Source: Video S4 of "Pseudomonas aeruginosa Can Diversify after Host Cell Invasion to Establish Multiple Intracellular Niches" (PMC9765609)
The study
The authors infect cultured human corneal and bronchial epithelial cells, and mouse corneas, with P. aeruginosa and use reporters, antibiotics, mutants and microscopy to study where the bacteria are in host cells and how they behave.

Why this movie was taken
It is the in vivo part. The cornea of an anaesthetised Lyz2cre+/mRosa-DTR mouse was scratched, inoculated with wild-type mPAO1 carrying pMG055, and imaged live by confocal, unfixed, at 15 h post-infection ("15HPI"), in the middle of the scratch. Host cell membranes carry a red fluorescent protein (magenta in the frames); myeloid-derived cells are green/yellow; bacteria constitutively express the blue protein EBFP2, shown cyan. Large panel: x-y view; strips to the right and below: side projections. Two small panels at far right are enlargements labelled "blebs" and "vacuoles" by the authors. Scale bar 20 µm. The printed clock runs from 0:00:00 to 1:25:48 (h:min:s); the frame interval is not stated.

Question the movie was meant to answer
Where are the bacteria relative to host cell membranes in the living cornea, and do their position and movement change over time?

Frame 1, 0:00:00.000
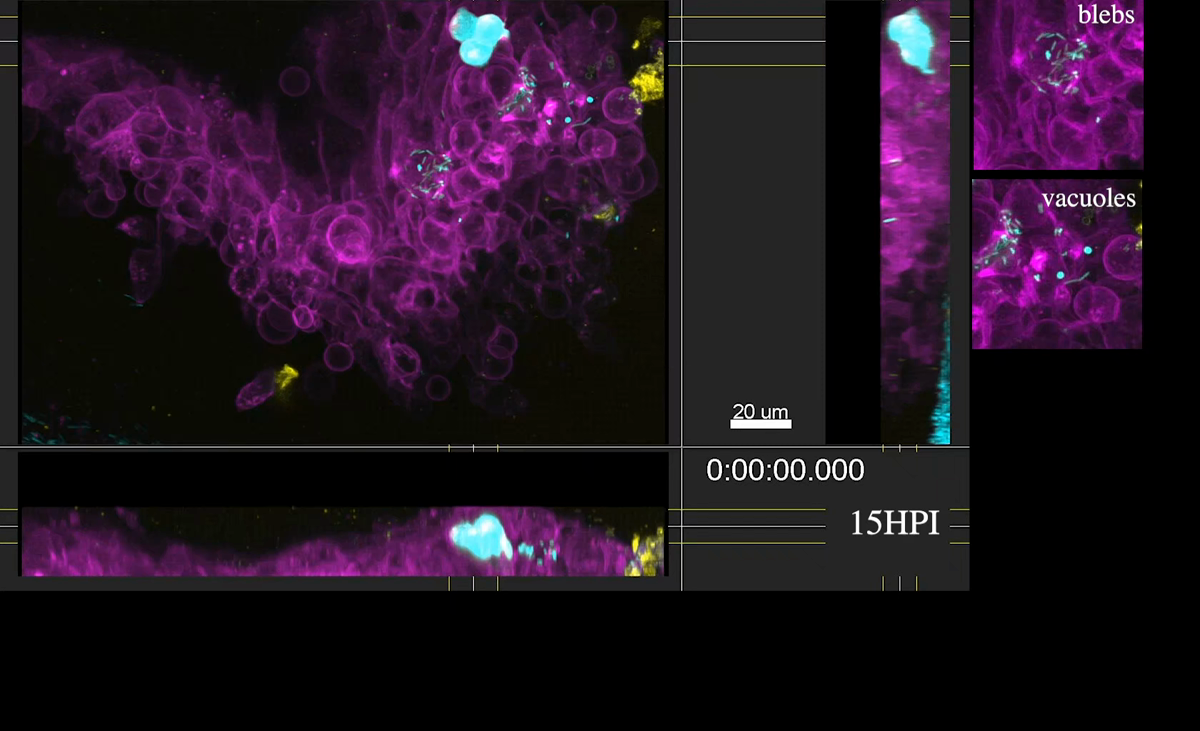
The corneal epithelium is normally a tight, stratified barrier whose junctions, mucins and shedding surface cells keep bacteria out. Here a scratch has breached it, and *P. aeruginosa* has had 15 h to colonise the wound. In cultured cells, the ADP-ribosylating activity of the type III effector ExoS is needed for membrane blebs that bacteria occupy, while wild-type bacteria are also found in vacuoles (PMC3776860); they can swim inside blebs (PMC6703432). The movie asks whether these niches exist in a living cornea; constitutive EBFP2 reports bacterial position, not type III secretion.

The epithelium is badly injured: some cells keep elongated, apposed borders, but along the ragged wound edge many membranes have become spheres roughly 8–17 µm across, consistent with rounded, swollen or blebbing cells. Bacteria are sharply clustered. In the bleb region, rods fill a circle about 15 µm wide; some lie along its smooth rim, others in an inner group. The vacuole region holds two compact round bodies, groups of rods and one long filament, probably an undivided bacterium. The intense three-lobed mass, nearly 20 µm wide, may be densely packed bacteria, although dead-cell autofluorescence is possible. Side sections through it place it within the epithelial depth, but do not prove membrane enclosure or test the bleb group. Another bacterial group lies at the far wound edge, outside the epithelium. Few myeloid cells, probably neutrophils or macrophages, lie nearby. Motility cannot be judged yet.

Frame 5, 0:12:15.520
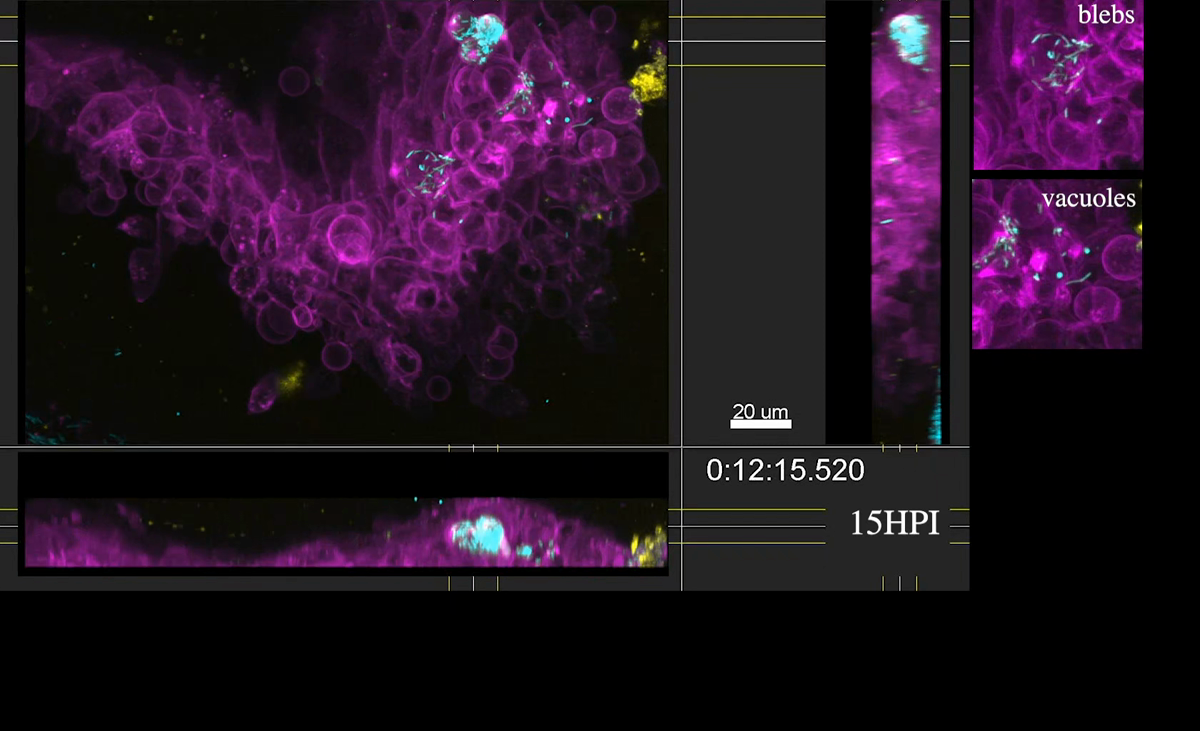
The bacteria are now behaving differently in different niches, and even within one niche. In the bleb region, rods along the rim have shifted around the same smooth arc at both 6 and 12 min, while much of the inner group, including one compact bright body, stays close to its place. Neighbouring epithelial membranes hold their positions, so tissue drift does not explain this. The rim bacteria are probably moving in a fluid space bounded by host membrane, although sampling is too sparse to give speed or show swimming. One rod now lies just outside the group. The filament in the vacuole region keeps its position, consistent with tight confinement; the round bodies also stay put but already look smaller by 12 min.

The bright mass changes most. Its left and lower lobes lose their uniform signal by 6 min and the upper right lobe partly by 12 min, exposing individual rods and rounded host membrane. The mass therefore contains bacteria, so autofluorescence alone cannot explain it. Rods in the two cleared lobes barely move between 6 and 12 min. The lobe-by-lobe loss suggests separate membrane compartments, perhaps leaking diffuse fluorescence as they rupture; loss or slowing of fast-moving bacteria is an alternative.

A few free rods also appear in the open wound, at different places at 6 and 12 min, as expected for extracellular bacteria.

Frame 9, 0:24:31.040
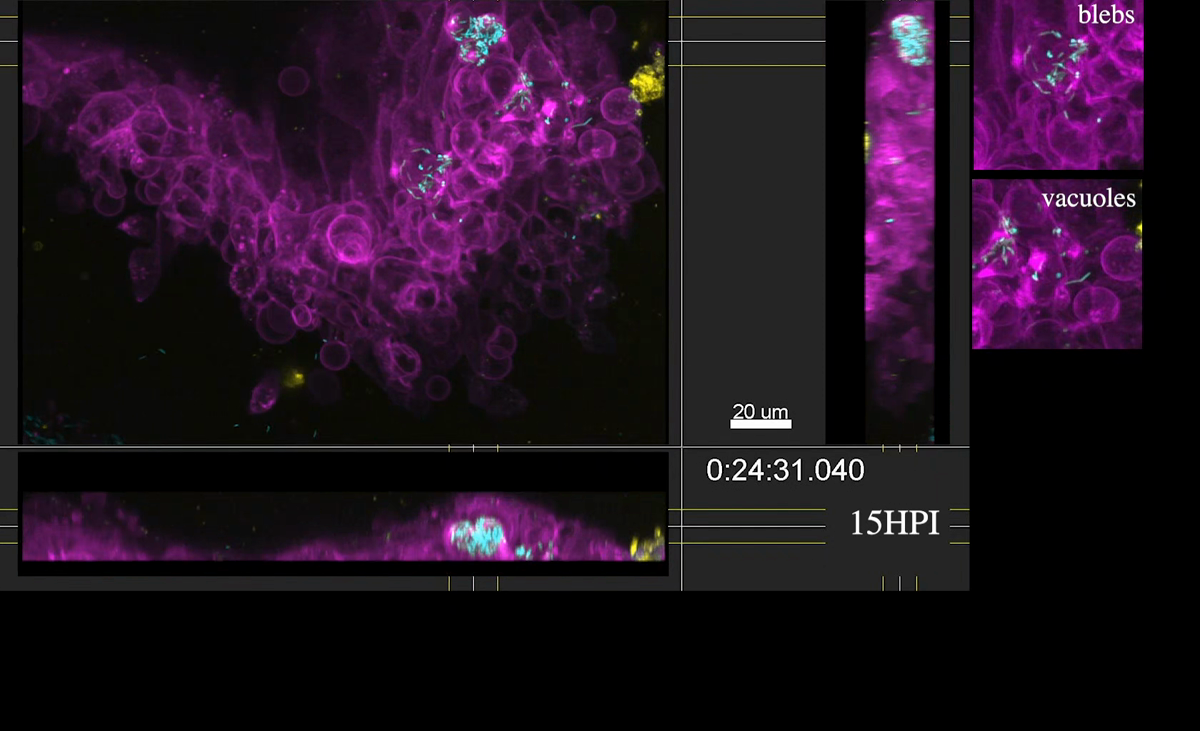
The bacterial niches are diverging further. In the bleb region the rim rods take new positions along the arc at 18 and again at 24 min, yet stay on the same circle, while most of the inner group holds its place. The rod just outside has hardly moved. Only part of this population therefore looks mobile, and the motion follows the compartment's edge.

In the vacuole region the round bodies hold position but shrink and dim stepwise, the one farther from the filament becoming barely visible by 24 min, while the adjacent filament stays equally bright. Such selective loss argues against general bleaching. The rounded bacteria may be losing wall integrity and leaking EBFP2, or being degraded in an acidifying vacuole. The imaged depth is creeping outward, but the filament and surrounding cell borders are unchanged, so loss of focus is a weaker explanation.

The bright mass resolves into rods almost throughout by 18 min, including in the side sections, and these rods then hardly move. Diffuse fluorescence was probably lost while many bacteria stayed, although gaps between the rods leave room for some escape.

More free rods pass through the wound, in different places at 18 and 24 min. The myeloid cell beside a detached epithelial cell almost fades from the section at 18 min and returns as a compact body, so it is changing shape or position.

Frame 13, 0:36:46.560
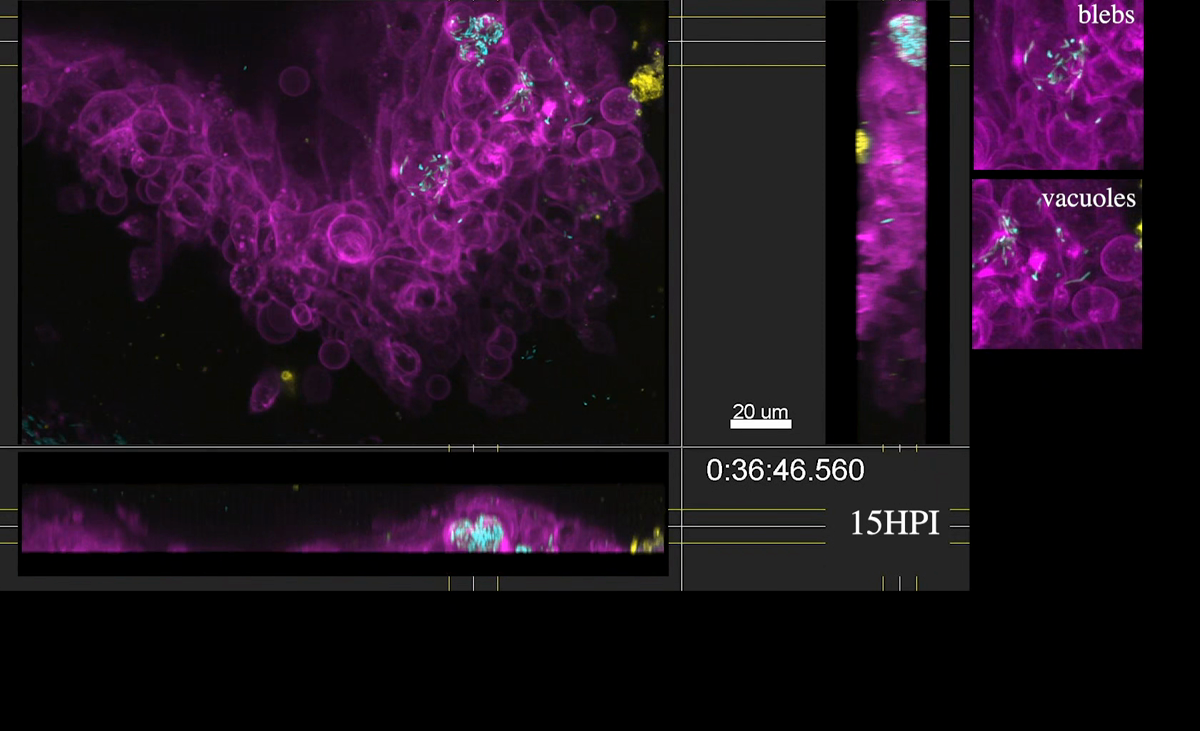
The contrast between mobile and confined bacteria persists. In the bleb region the rim rods sit on one part of the arc at 30 min and another at 36 min, while most inner rods keep their arrangement. This fits some bacteria moving along the edge of a fluid, enclosed space, with the host membrane probably acting as the barrier, beside others that are packed, attached or not swimming. Containment may be incomplete: the rod outside is missing at 30 min, when one projects from the group towards its place, and a rod is back there at 36 min. The dense group keeps its place too, with no sign of mass escape.

In the vacuole region the filament and the neighbouring branched cluster hold their positions. The round body beside the filament stays dim, and a rod lies next to the compact pair above, so confinement there is tight but not absolute.

Free rods are scarce in the wound at 30 min, but a group of them lies beyond the cell margin at 36 min, again probably extracellular bacteria passing through. The myeloid cell beside a detached epithelial cell extends along it at 30 min, then rounds up, consistent with probing; no uptake of bacteria is visible.

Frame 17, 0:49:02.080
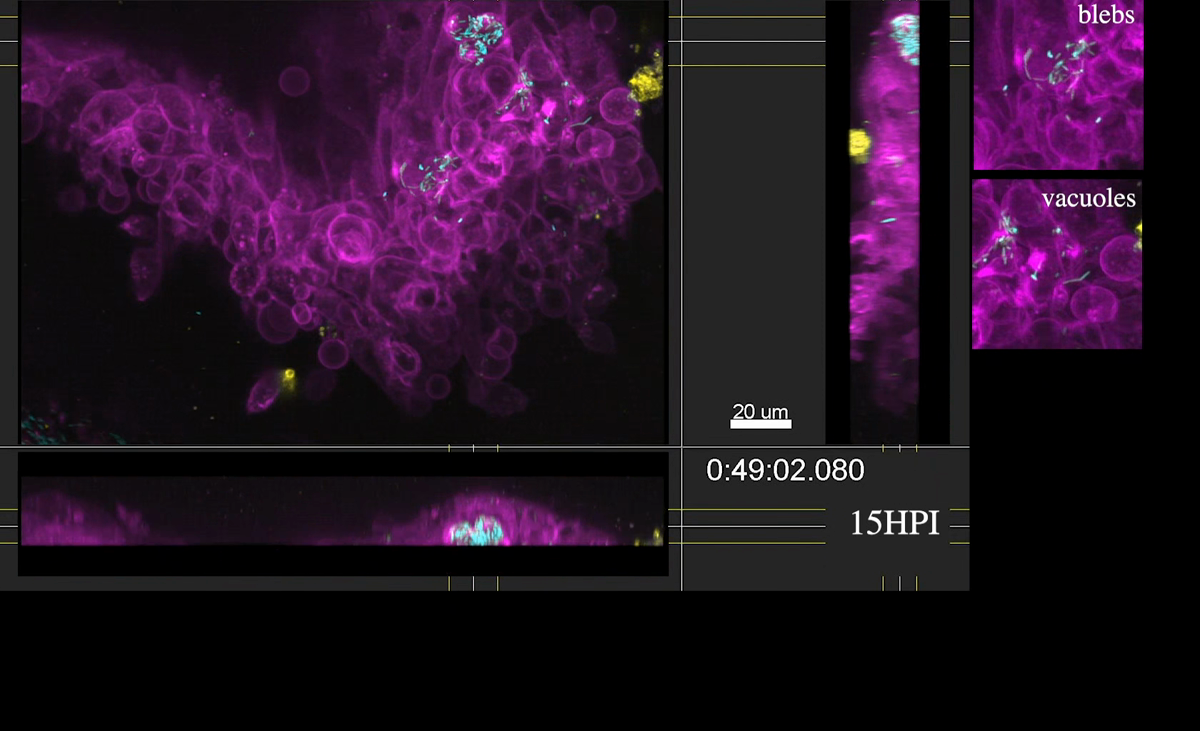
The moving bacteria in the bleb region map the edge of their compartment. One bright group sits on the arc at 43 min, and by 49 min rods lie end to end along more of it, as expected if they press against a curved host membrane, although a bent filament could look similar. The inner rods scarcely change, and the rim shifts less than in the first half hour, so movement may be slowing. One bright rod now sits about 5 µm beyond that side. It may have escaped from the group or arrived from the wound, so containment is not clearly complete. The rods on the opposite side barely move.

The filament and branched cluster in the vacuole region keep their places, which again fits tight confinement. In the side sections the dense group is increasingly cut off at its deep edge as the imaged depth moves outward, so that apparent shrinkage is not evidence of bacterial loss; face-on it looks the same.

The rods seen in the open wound at 36 min are gone by 43 min, and others appear elsewhere, supporting free extracellular bacteria. The myeloid cell on the detached epithelial cell extends again, with no visible uptake. Another, rounded myeloid cell is coming into the side section above the epithelium's outer surface.

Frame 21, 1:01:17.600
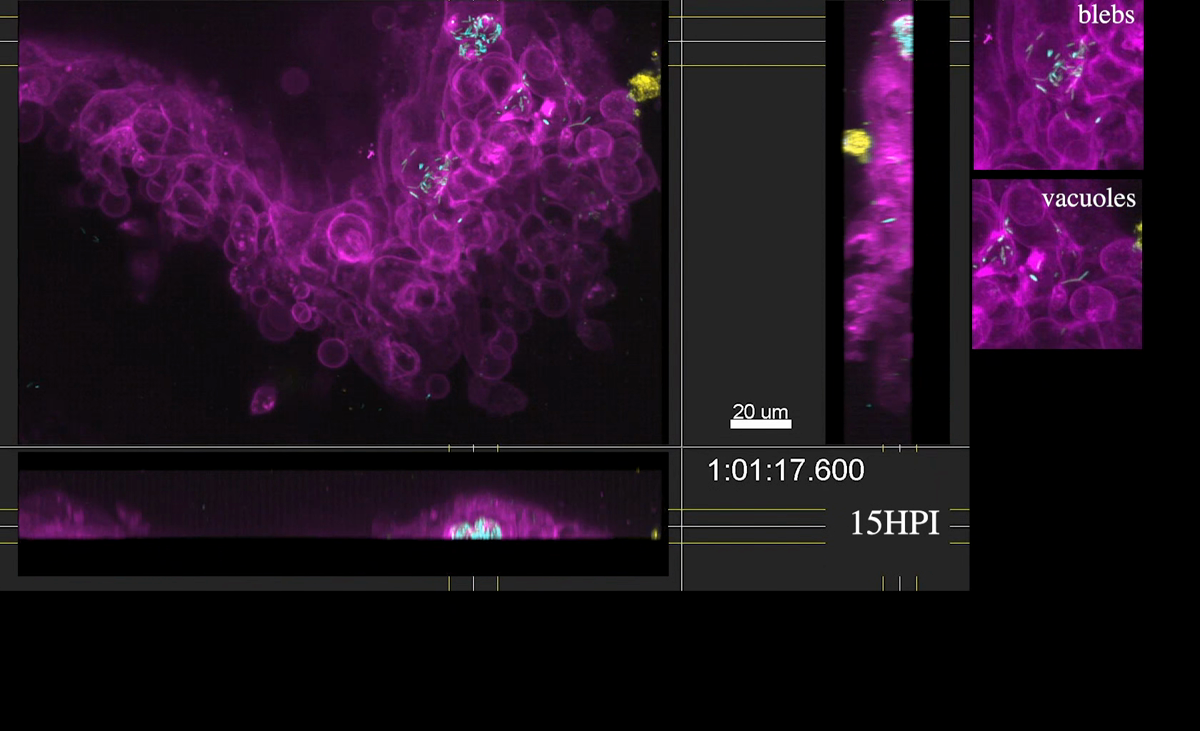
The rim bacteria in the bleb region still move. At 55 min rods follow curved tracks on both sides of the group, but by 61 min the smooth arc has broken into separate rods spaced along the same circle, while most inner rods keep their places. This favours separate bacteria temporarily lining a curved host membrane over one bent filament, though a filament could have left the imaged depth. The bright rod outside disappears by 55 min, leaving its origin unresolved, while the rods on the opposite side still barely move.

In the vacuole region the filament stays fixed and bright. The small bodies above it and part of the branched cluster dim, which could reflect degradation, but the deepest planes are now starting to leave the imaged depth, so drift is likely to contribute.

The myeloid cell on the detached epithelial cell fades at 55 min and is gone by 61 min. It may have crawled off, but neighbouring detached cells fade too, so drift is equally plausible. The bacterial group at the far wound edge, fixed in place until 49 min, also largely disappears, more probably by leaving the imaged depth than by dispersing.

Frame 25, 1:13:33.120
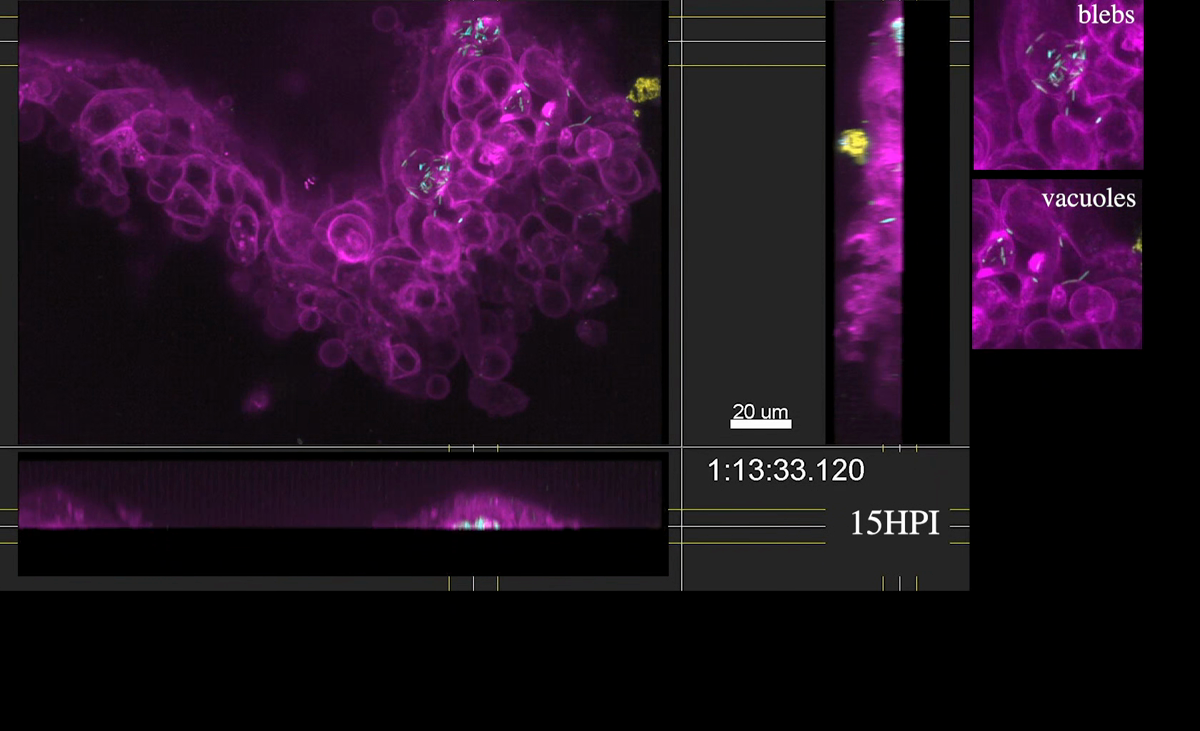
The bleb bacteria now look enclosed by host membrane rather than merely grouped, and their movement has nearly stopped. The rim rods hold almost the same positions at 61, 67 and 73 min, unlike the first half hour, and the inner rods change little. Mobile bacteria may have slowed, settled or left the imaged depth, which keeps moving outward. A rounded membrane outline becomes clearer around them at 67 min, with several outer rods lying along it. This strengthens the earlier inference of a compartment with a membrane limit, although one view cannot show that it is sealed. Two rods outside it stay close to their places, probably held between host cells.

In the vacuole region the clustered rods, called branched earlier, now resolve as separate bacteria inside a small membrane-bound profile. They and the filament hardly move. A rod beside them dims while another appears in a narrow membrane cleft; depth drift could explain both.

Free rods appear in the wound at 67 min and are gone by 73 min, again suggesting extracellular movement. In the side section the rounded myeloid cell, about 10 µm across, lies over the epithelium's outer surface and carries bacterial-channel signal at its outward edge. It is not the cell at the wound margin, and overlap in this section cannot establish uptake.

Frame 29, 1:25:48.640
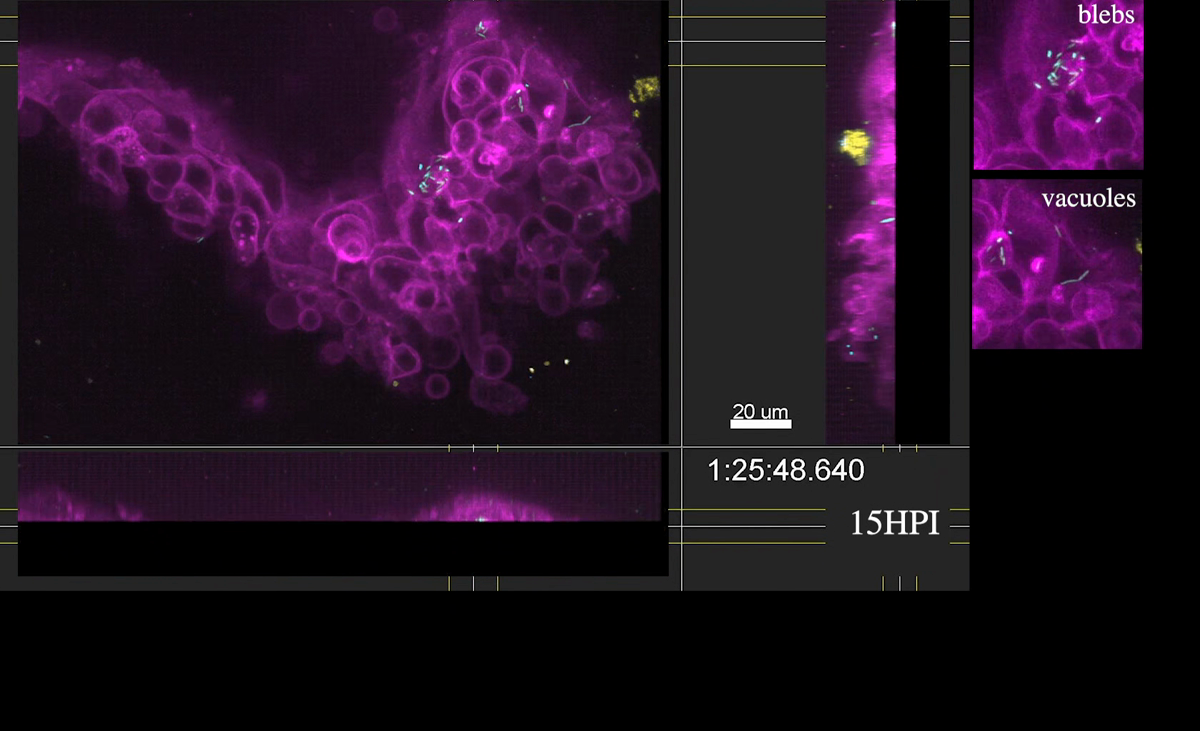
Little bacterial movement remains inside the tissue. The bleb-region rods that stay visible keep their positions at 79 and 86 min, with no mass escape. They occupy a smaller area because two rods on the outer arc fade; the section, which is losing its deeper planes, may be cutting less of the compartment, so this need not mean shrinkage or bacterial loss. Of the neighbouring rods, the bright one stays fixed, as it has since the start, while the other fades. In the vacuole region the filament and the rods in the small membrane-bound profile barely move, consistent with tight confinement, though non-motile bacteria would look the same. The two regions now behave alike, so the earlier difference was a phase of movement along the bleb's rim rather than a permanent state.

The dense group shrinks as it leaves the imaged depth, so its fate is unknown. Free rods and small specks enter the open wound at 79 min and change position by 86 min. Several carry myeloid-channel signal, suggesting drifting cell debris rather than only free bacteria. Bacterial-channel signal stays at one edge of the rounded myeloid cell on the outer surface, consistent with attached or ingested bacteria, but spectral overlap is possible.

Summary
The scratch has broken the corneal epithelium's barrier, and by 15 h *P. aeruginosa* occupies separate niches among injured, rounded or blebbed epithelial cells. In the bleb region, rods lie in a circle about 15 µm wide. Those along its rim change position at most roughly 6 min time points until 61 min, most in the first half hour, as expected for motile bacteria in a fluid space bounded by host membrane. Most inner rods hold their places throughout, and from 61 min the visible rim rods stop moving too. A rounded membrane outline is clear around them at 67 min. In the vacuole region, a filament and neighbouring rods barely move, while two small round bodies shrink and dim, mostly by 24 min. A bright three-lobed mass loses its uniform signal between 0 and 18 min, revealing rods that then stay nearly still. Free bacteria probably pass through the open wound at most time points. The few myeloid cells do not visibly enter the main bacterial groups. The imaged depth moves steadily outward, so losses from about 55 min, including the dense group's near disappearance by 86 min, say little about bacterial fate.

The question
Partly. Bacteria lie closely associated with host membranes: a group in a cell-sized, probably membrane-bounded space, and nearly fixed bacteria in or beside small membrane profiles. Movement differs within the bleb as well as between niches, and it changes with time. The bleb panels at 0, 12, 24, 36 and 61 min show the rim rods moving around one arc past a nearly fixed inner group; 61 to 86 min shows little movement; the vacuole panels show the fixed filament. The membrane outline at 67 min supports an intracellular position but does not prove sealed enclosure, and the side views are sections centred on the dense mass, so they test that group better than the bleb group. No mass escape is seen, though single rods outside the bleb come and go. Sampling is too sparse for speed or type of motility, and immobile bacteria could be confined, attached or simply non-motile.

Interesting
1. The dense mass loses diffuse signal lobe by lobe, and the remaining rods are almost still. Leaked EBFP2 may escape from separate membrane compartments as they fail; alternatively, fast-swimming bacteria that blurred into a glow stop or leave, or bleaching relieves detector saturation. The change is clear, the cause uncertain. Fast imaging with a membrane-integrity dye and varied laser dose would separate these.

2. Round bacterial bodies fade while the adjacent filament stays bright. They may be wall-deficient or degrading bacteria, and the filament may have stopped dividing under stress. Most of the fading precedes any loss of depth from the section, so drift is an unlikely cause, but confidence in the mechanism is low. In cultured corneal cells, bacteria without ExoS more often occupy acidified vacuoles (PMC3776860). Wall and lysosome labels, a pH-stable second reporter and division or SOS reporters would test this.

3. Bleb movement is confined to the rim and fades after about an hour. In cultured cells *P. aeruginosa* swims inside blebs (PMC6703432), so rim rods may be swimmers held against a curved membrane, and their stopping may mark exhausted fuel or oxygen, host-cell death, imaging stress or loss of depth. Confidence is moderate for the pattern and low for the cause. Fast imaging with a flagellar mutant and a cell-viability dye would help.

4. Few myeloid cells are near the bacteria, and one on the outer surface carries bacterial-channel signal at its edge late on. Epithelial niches may shelter bacteria from phagocytes, while exposed ones are captured. Confidence is low: this is one small field, and spectral overlap is possible. Whole-wound imaging, single-label controls and phagocyte depletion would help.

